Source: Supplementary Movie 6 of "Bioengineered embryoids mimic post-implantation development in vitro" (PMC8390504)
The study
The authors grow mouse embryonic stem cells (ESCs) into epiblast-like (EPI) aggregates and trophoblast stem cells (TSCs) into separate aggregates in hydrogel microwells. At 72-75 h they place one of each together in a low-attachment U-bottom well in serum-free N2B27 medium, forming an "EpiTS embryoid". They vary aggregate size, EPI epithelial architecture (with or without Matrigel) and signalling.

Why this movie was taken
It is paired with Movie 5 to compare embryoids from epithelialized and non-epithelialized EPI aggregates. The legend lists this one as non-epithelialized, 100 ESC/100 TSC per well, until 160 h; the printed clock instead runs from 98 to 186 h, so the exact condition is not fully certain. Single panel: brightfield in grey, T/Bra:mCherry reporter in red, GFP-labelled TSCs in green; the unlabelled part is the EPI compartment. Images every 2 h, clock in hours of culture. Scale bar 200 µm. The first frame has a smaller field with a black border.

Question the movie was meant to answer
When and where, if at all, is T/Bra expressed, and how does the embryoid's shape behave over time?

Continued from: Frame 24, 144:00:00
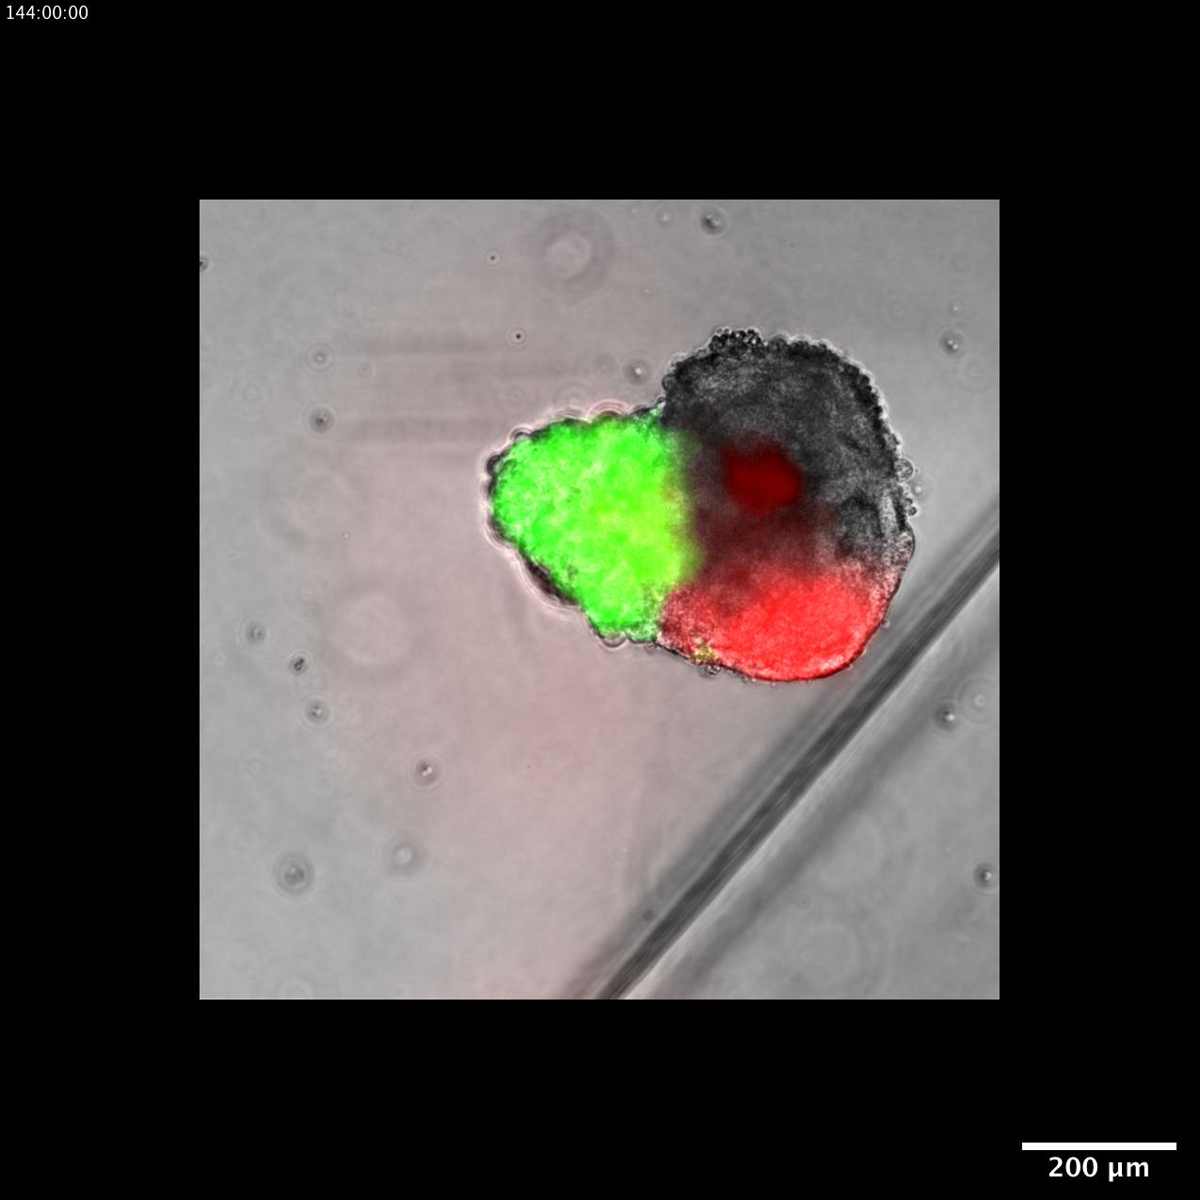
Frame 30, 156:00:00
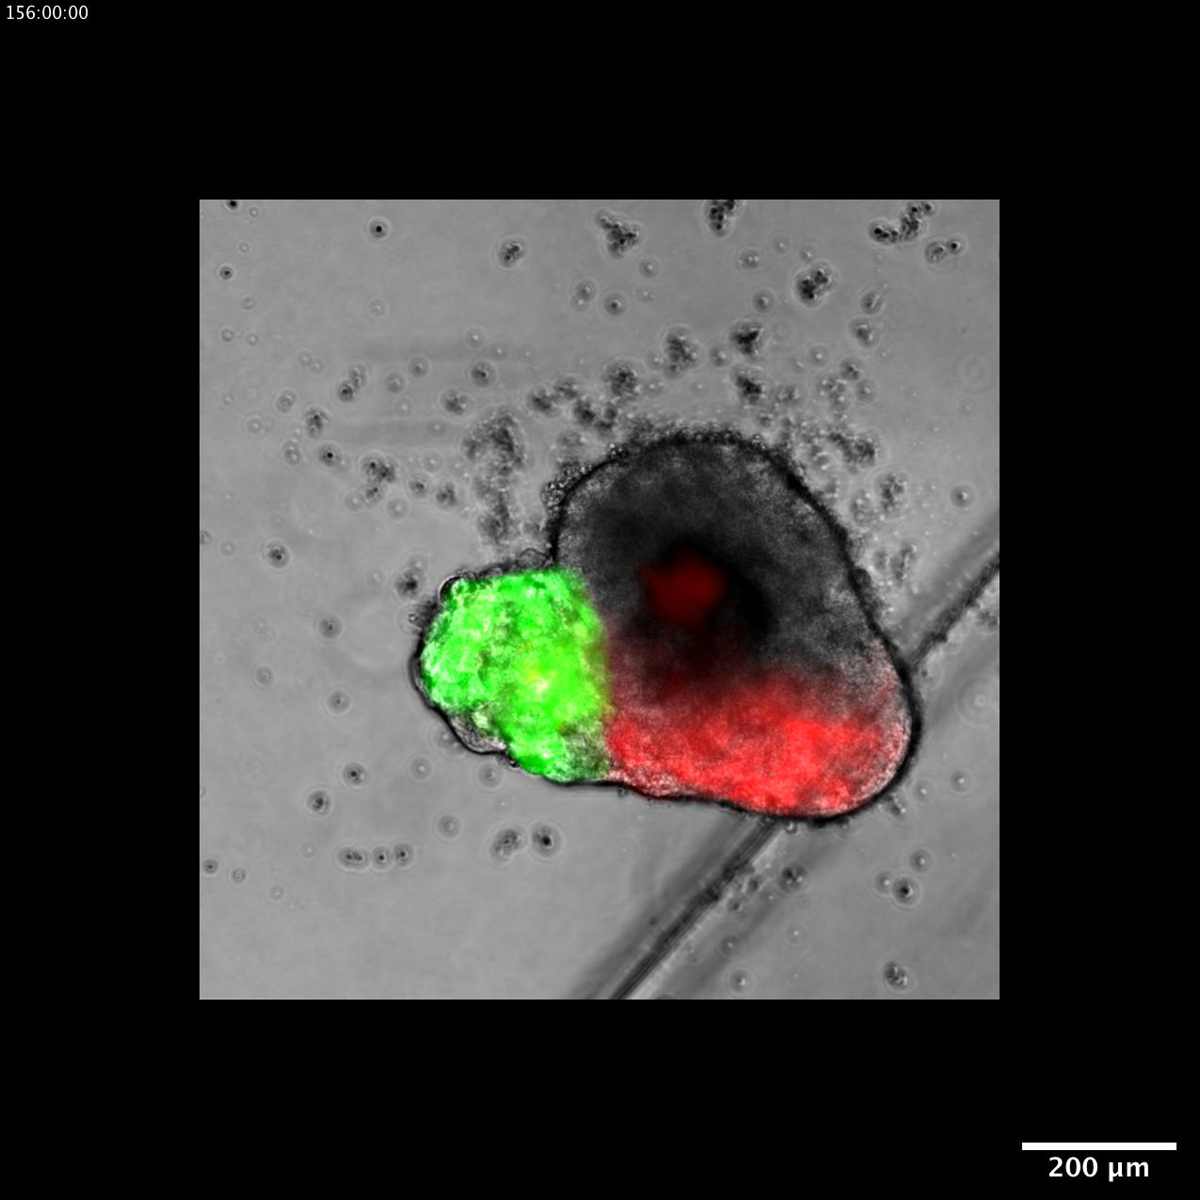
The EPI compartment begins to change shape along its T/Bra side, stretching it into a blunt lobe that points away from the trophoblast. The T/Bra domain lengthens from about 300 to 400 µm along that flank, and the whole EPI reaches about 570 µm, tapering from a broad T/Bra-negative dome toward the lobe. Growth and directed cell rearrangement could both contribute; in gastruloids, T/Bra-expressing tissue similarly marks the elongating end. mCherry is now a mottled band reaching the trophoblast junction, with a weaker outer rim at the lobe's tip. Expression may be becoming uneven, or labelled cells spreading among others.

The trophoblast hardly grows and its GFP becomes patchier, so EPI expansion drives most of the shape change. A small cluster of rounded, red-labelled cells sits on the trophoblast surface from about 146 to 152 h and then disappears, probably shed.

The T/Bra-negative rim loses its studding of rounded cells by about 152 h as debris gathers beside it, so the surface difference I linked to cohesion was largely transient shedding, although focus also shifts. The core signal stays compact, separate and steady in brightness from 146 h, consistent with autofluorescence.

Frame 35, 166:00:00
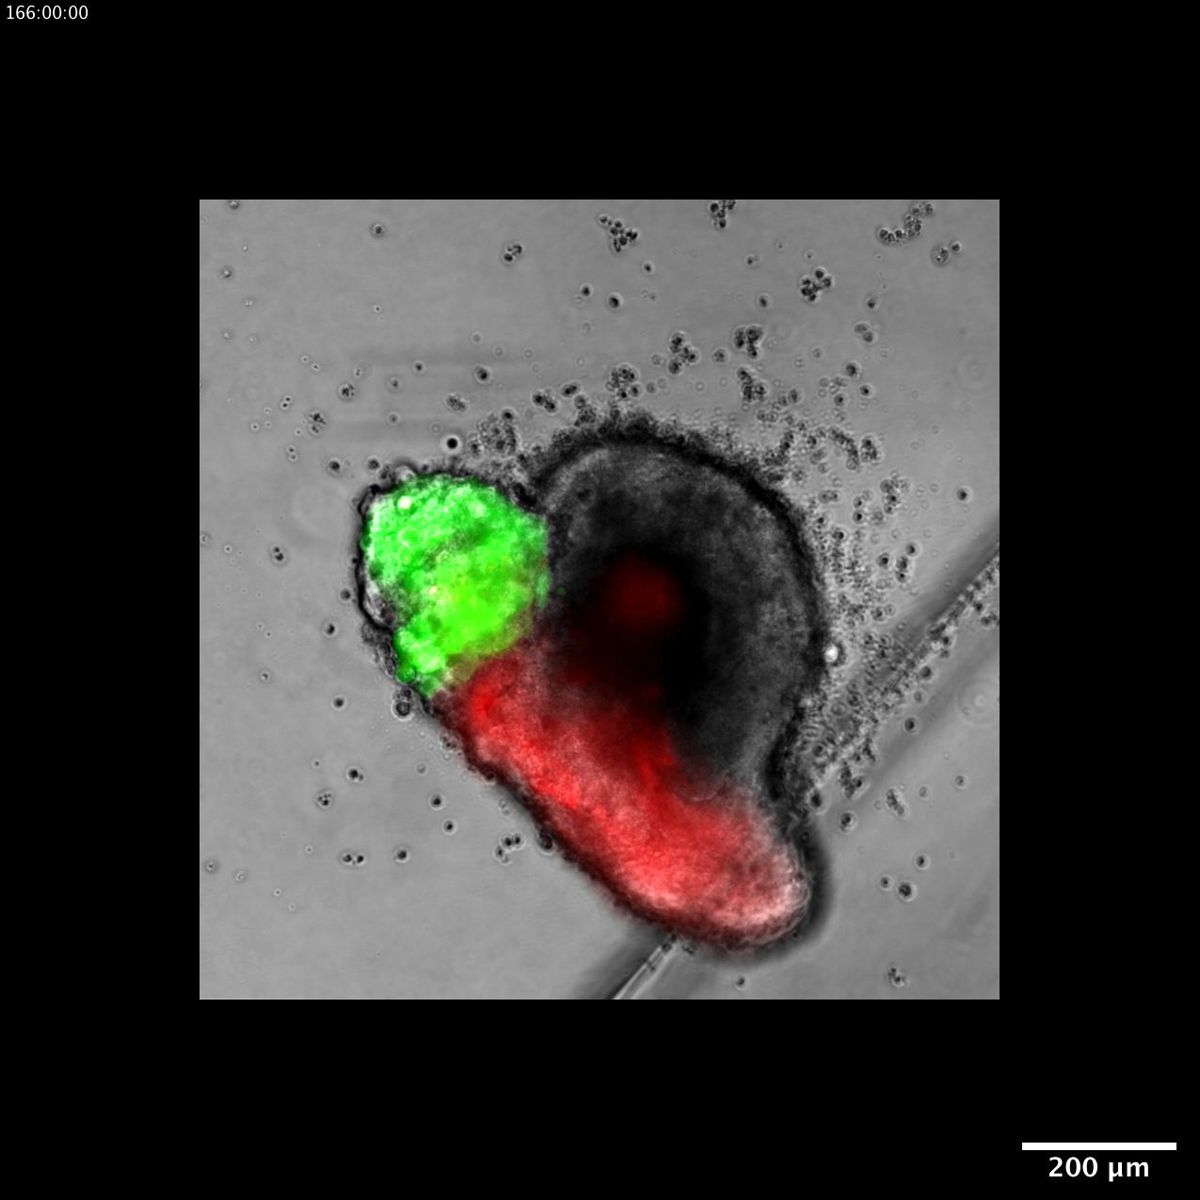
The EPI compartment is now clearly elongating, and almost all of the extension comes from its T/Bra flank. The blunt lobe becomes a finger-like protrusion as a concave waist appears around 160 h and deepens. The EPI grows steadily to about 720 µm long, while the T/Bra-negative dome stays near 380 µm wide. The T/Bra domain lengthens from roughly 390 to 530 µm without obvious narrowing, so proliferation or cell recruitment probably adds to any convergent extension. In gastruloids, a T/Bra-positive pole extends similarly, in a posterior-like way.

The protrusion points obliquely away from the trophoblast. The whole embryoid turns by about 25-30°, but that cannot produce the lengthening or the waist. The trophoblast barely grows and stays separate.

mCherry now runs strongly from the trophoblast junction into the protrusion and is weaker at its tip, so the distal maximum I noted earlier has not persisted. Cells again stud the dome as fragments collect beside it, suggesting continued shedding, though sharper focus exaggerates this. The core signal blurs and dims by about a quarter but remains separate, while the dense dark core around it widens.

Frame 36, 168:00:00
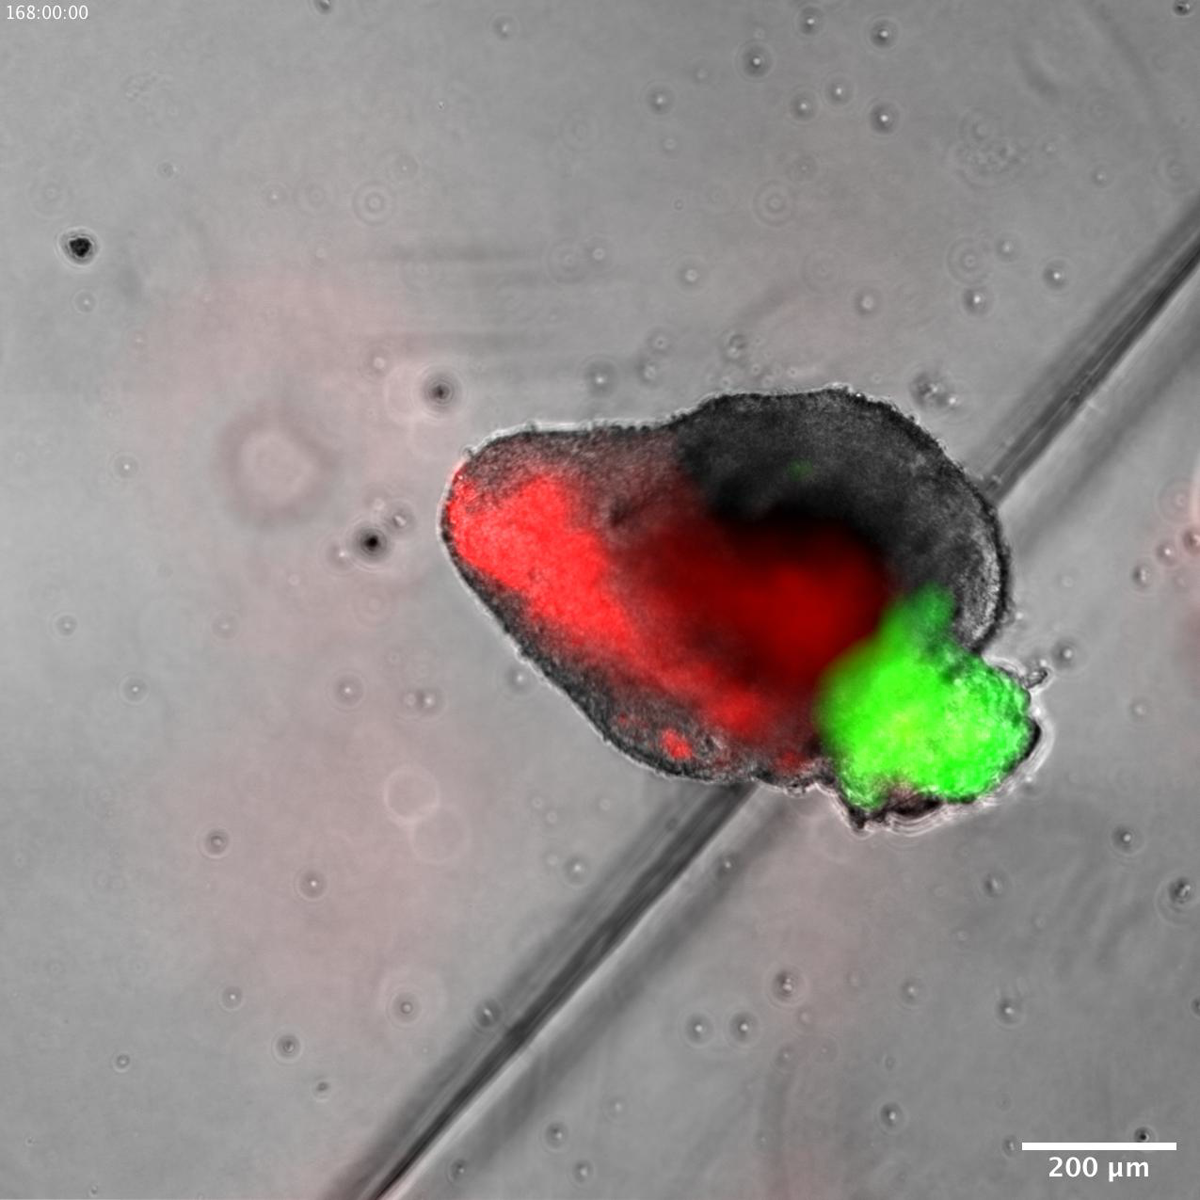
The elongated body plan survives being turned over: the EPI still has a T/Bra-rich protrusion pointing away from the trophoblast and a T/Bra-negative dome beside it. The order of these parts around the embryoid is mirrored and shed cells vanish again, so another medium change 24 h after the last is likely. EPI length is about 730 µm and the T/Bra domain about 550 µm, little beyond the trend, while the broader taper and shallower waist probably reflect the new face.

This face shows mCherry strongest in the distal protrusion and reaching its tip, tapering to a band and scattered clusters near the trophoblast. I said the distal maximum had not persisted, but it evidently depends on viewing side. A T/Bra-low layer now covers much of the outer flank, suggesting sorting, local downregulation or a separate cell population.

The core signal looks broader and merges dimly with the T/Bra band. Raised background inflates it, but deep T/Bra expression is harder to exclude alongside autofluorescence.

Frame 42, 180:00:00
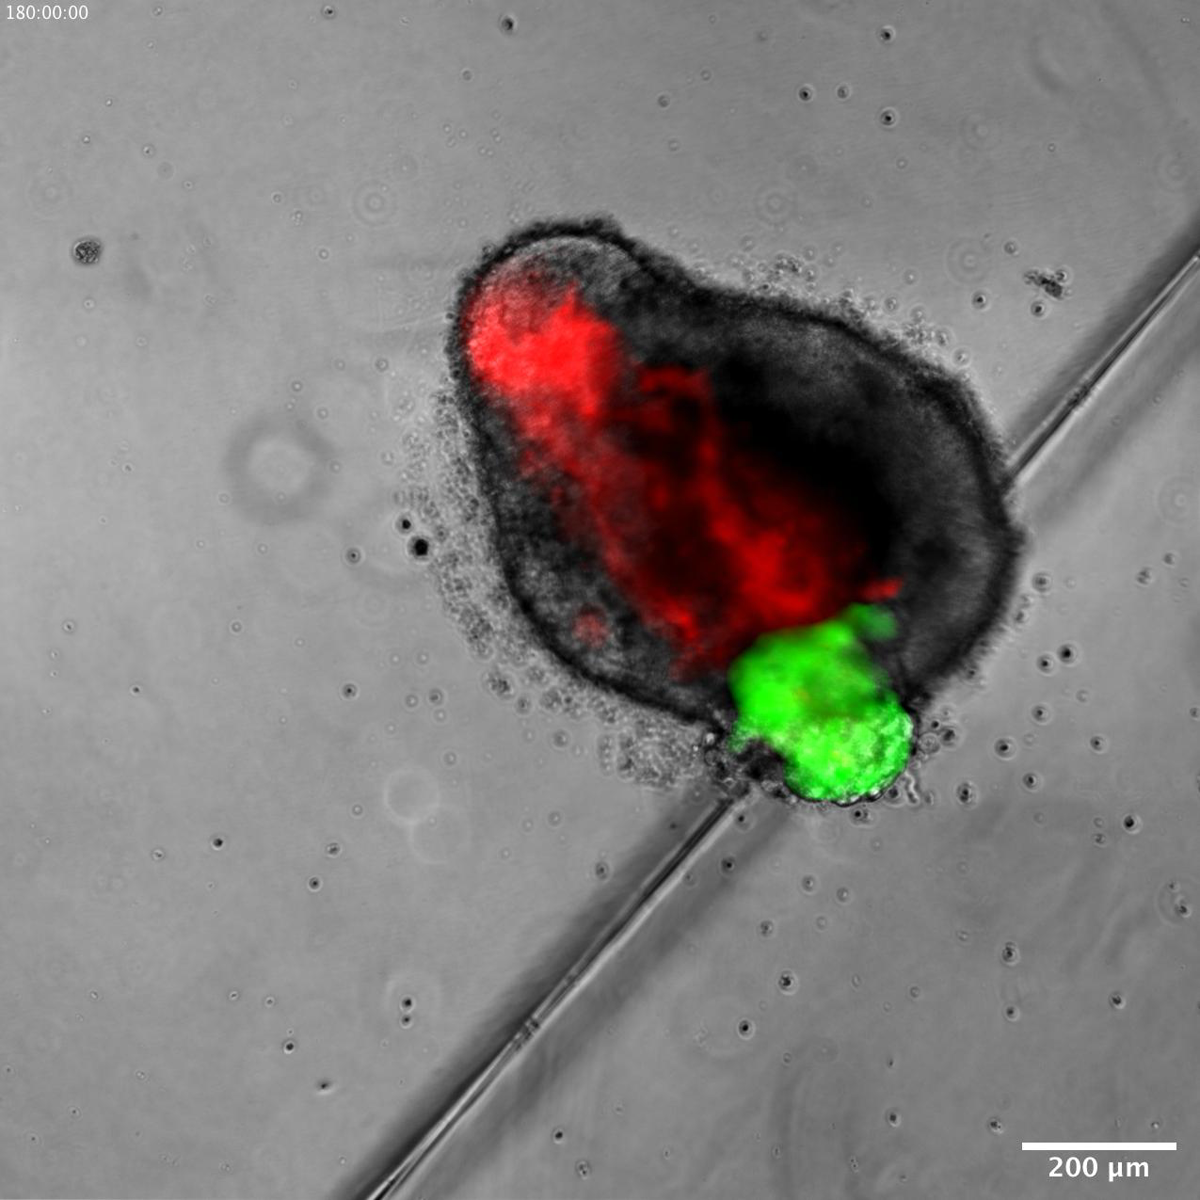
The EPI compartment now grows in girth as well as length, so elongation no longer dominates. It lengthens from about 730 to 805 µm, but its trophoblast-side base broadens from about 510 to 610 µm, probably through proliferation of the T/Bra-low tissue thickening along the outer flank. The protrusion persists as the embryoid turns.

Bright T/Bra:mCherry becomes confined to the distal protrusion as the connecting band dims gradually, and from about 178 h a weakly labelled cap emerges at the tip, which mCherry had reached until then. Total mCherry signal barely changes after 170 h, so labelled cells gathering distally fit as well as cells leaving the T/Bra state, as in nascent mesoderm; overlying T/Bra-low tissue could also hide signal.

From 176 h the core resolves into strands reaching the trophoblast, in the same arrangement as the earlier haze and abruptly enough to reflect refocusing. Their cell-scale texture makes my autofluorescence reading less likely: much of that signal was probably deep T/Bra tissue, though dying cells may contribute.

Small cells and fragments accumulate again around the EPI. The trophoblast stays compact and largely separate, but its GFP-positive area shrinks by about 12% after 170 h as the EPI shoulders start to close around it.

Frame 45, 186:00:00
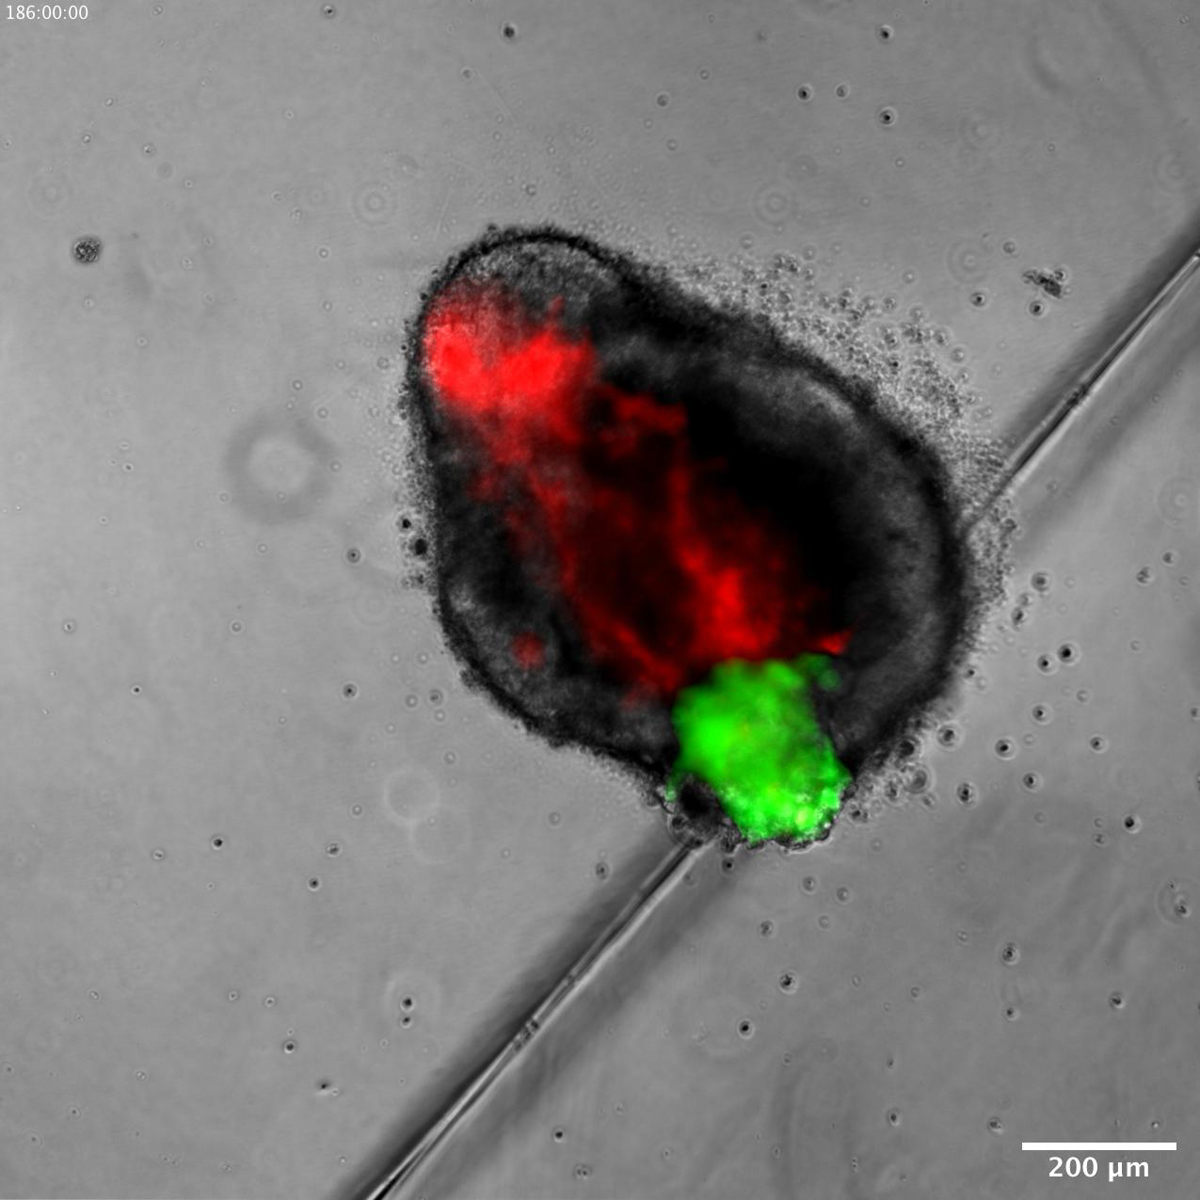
The EPI compartment lengthens only about 4% over these last 6 hours while its projected area still grows about 9%, so growth now goes mainly into girth. Its protrusion becomes blunter: the waist on the dome side nearly straightens and the T/Bra-low cap at the tip persists. T/Bra:mCherry now forms a compact band across the protrusion just behind that cap, while its link along the flank to the inner strands fades. Total mCherry falls only about 5%, so some flank cells may be losing T/Bra as they differentiate, but there is no broad shutdown; tilt or overlying tissue could mimic the fading. The strands keep their pattern, supporting deep T/Bra-expressing tissue over autofluorescence alone.

The EPI shoulders reach further around the trophoblast, whose exposed part shrinks by about a third and whose GFP-positive area falls by about 6%. Differential adhesion could drive this partial engulfment, though a slight roll could contribute. Shed cells mostly change sides as the embryoid drifts.

Overall, T/Bra becomes detectable around 126-128 h in one EPI flank, which elongates and then thickens. Without a TSC-free control here, the trophoblast's role remains inferred.

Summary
The EpiTS embryoid pairs pluripotent epiblast-like cells with TSCs, a possible BMP source that in embryos cooperates with epiblast Nodal and Wnt to induce T/Bra. From 98 to about 114 h the aggregates adhere and their outline temporarily smooths, yet GFP-labelled TSCs stay largely unmixed with a round EPI compartment showing no T/Bra signal. Diffuse core signal is first displayed at 122 h, when imaging settings also change, so its onset is undated. Clear T/Bra:mCherry starts in one EPI flank around 126-128 h, forms a marginal crescent by 134 h and fills a flank cap by 144 h, probably through local Wnt/Nodal feedback. That flank stretches from about 150 h and becomes a finger-like protrusion by 166 h, while the T/Bra-negative dome stays rounded. Growth and perhaps convergent extension could drive this, as in gastruloids. After about 170 h T/Bra-low tissue thickens the EPI, and by 186 h T/Bra occupies a band behind a weakly labelled tip plus internal strands, with little loss of total signal. The EPI grows from about 260 to 840 µm; the trophoblast hardly grows, and its GFP-positive area shrinks about 17% after 170 h as it is partly enclosed.

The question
Yes: the EPI compartment expresses T/Bra, clearly from about 126-128 h; weak earlier expression cannot be excluded, because red signal was not displayed at all before 122 h. Expression is one-sided (134 h) and persists when the embryoid is turned (144 h), then extends along a protrusion (168 h) and ends as a distal band with internal strands (186 h). Shape goes from two joined balls (98 h) through a bulging EPI to an elongated body that later broadens and blunts. The movie answers clearly for this one embryoid, but only partly for exact onset and deep expression. It cannot show what epithelialization or trophoblast contributes: the condition is uncertain (its 98-186 h clock and imaging step match Movie 7, labelled epithelialized), and it has no TSC-free control.

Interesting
1. The T/Bra flank elongates obliquely away from the trophoblast, and its brightest mCherry is often distal (144, 168 h). Contact may trigger T/Bra while EPI feedback chooses the side; gastruloids polarise T/Bra without extraembryonic tissue or BMP signalling (PMC5702072), so trophoblast might only bias it. The geometry is convincing, the mechanism a guess. The Dkk1 and Noggin movies cannot help as supplied, since Movies 8 and 10 show the same embryoid. Test: live Wnt and Nodal reporters, BMP-deficient TSCs, TSC removal at successive times.

2. The core signal resolves into strands between the trophoblast and protrusion (186 h). They could be deep T/Bra-expressing cells, perhaps ingressed mesoderm, or partly dying tissue. I favour T/Bra moderately for the late strands, since refocusing coincided with the change. The early core is more open: in Movie 4, with the same cell numbers, dim internal foci precede marginal T/Bra by about 20 h. Test: light-sheet imaging, reporter-free controls, and sections stained for T/Bra, cleaved caspase-3, SOX17 and FOXA2.

3. The trophoblast barely grows, and EPI shoulders partly enclose it by 186 h. TSCs self-renew in FGF4 and heparin and differentiate without them (PMC5992522), so N2B27 may not maintain them, and differential adhesion may drive the wrapping. Failed growth is fairly secure; both causes are guesses. Test: EdU, CDX2 and differentiation-marker staining, FGF4 supplementation, and cadherin perturbation.

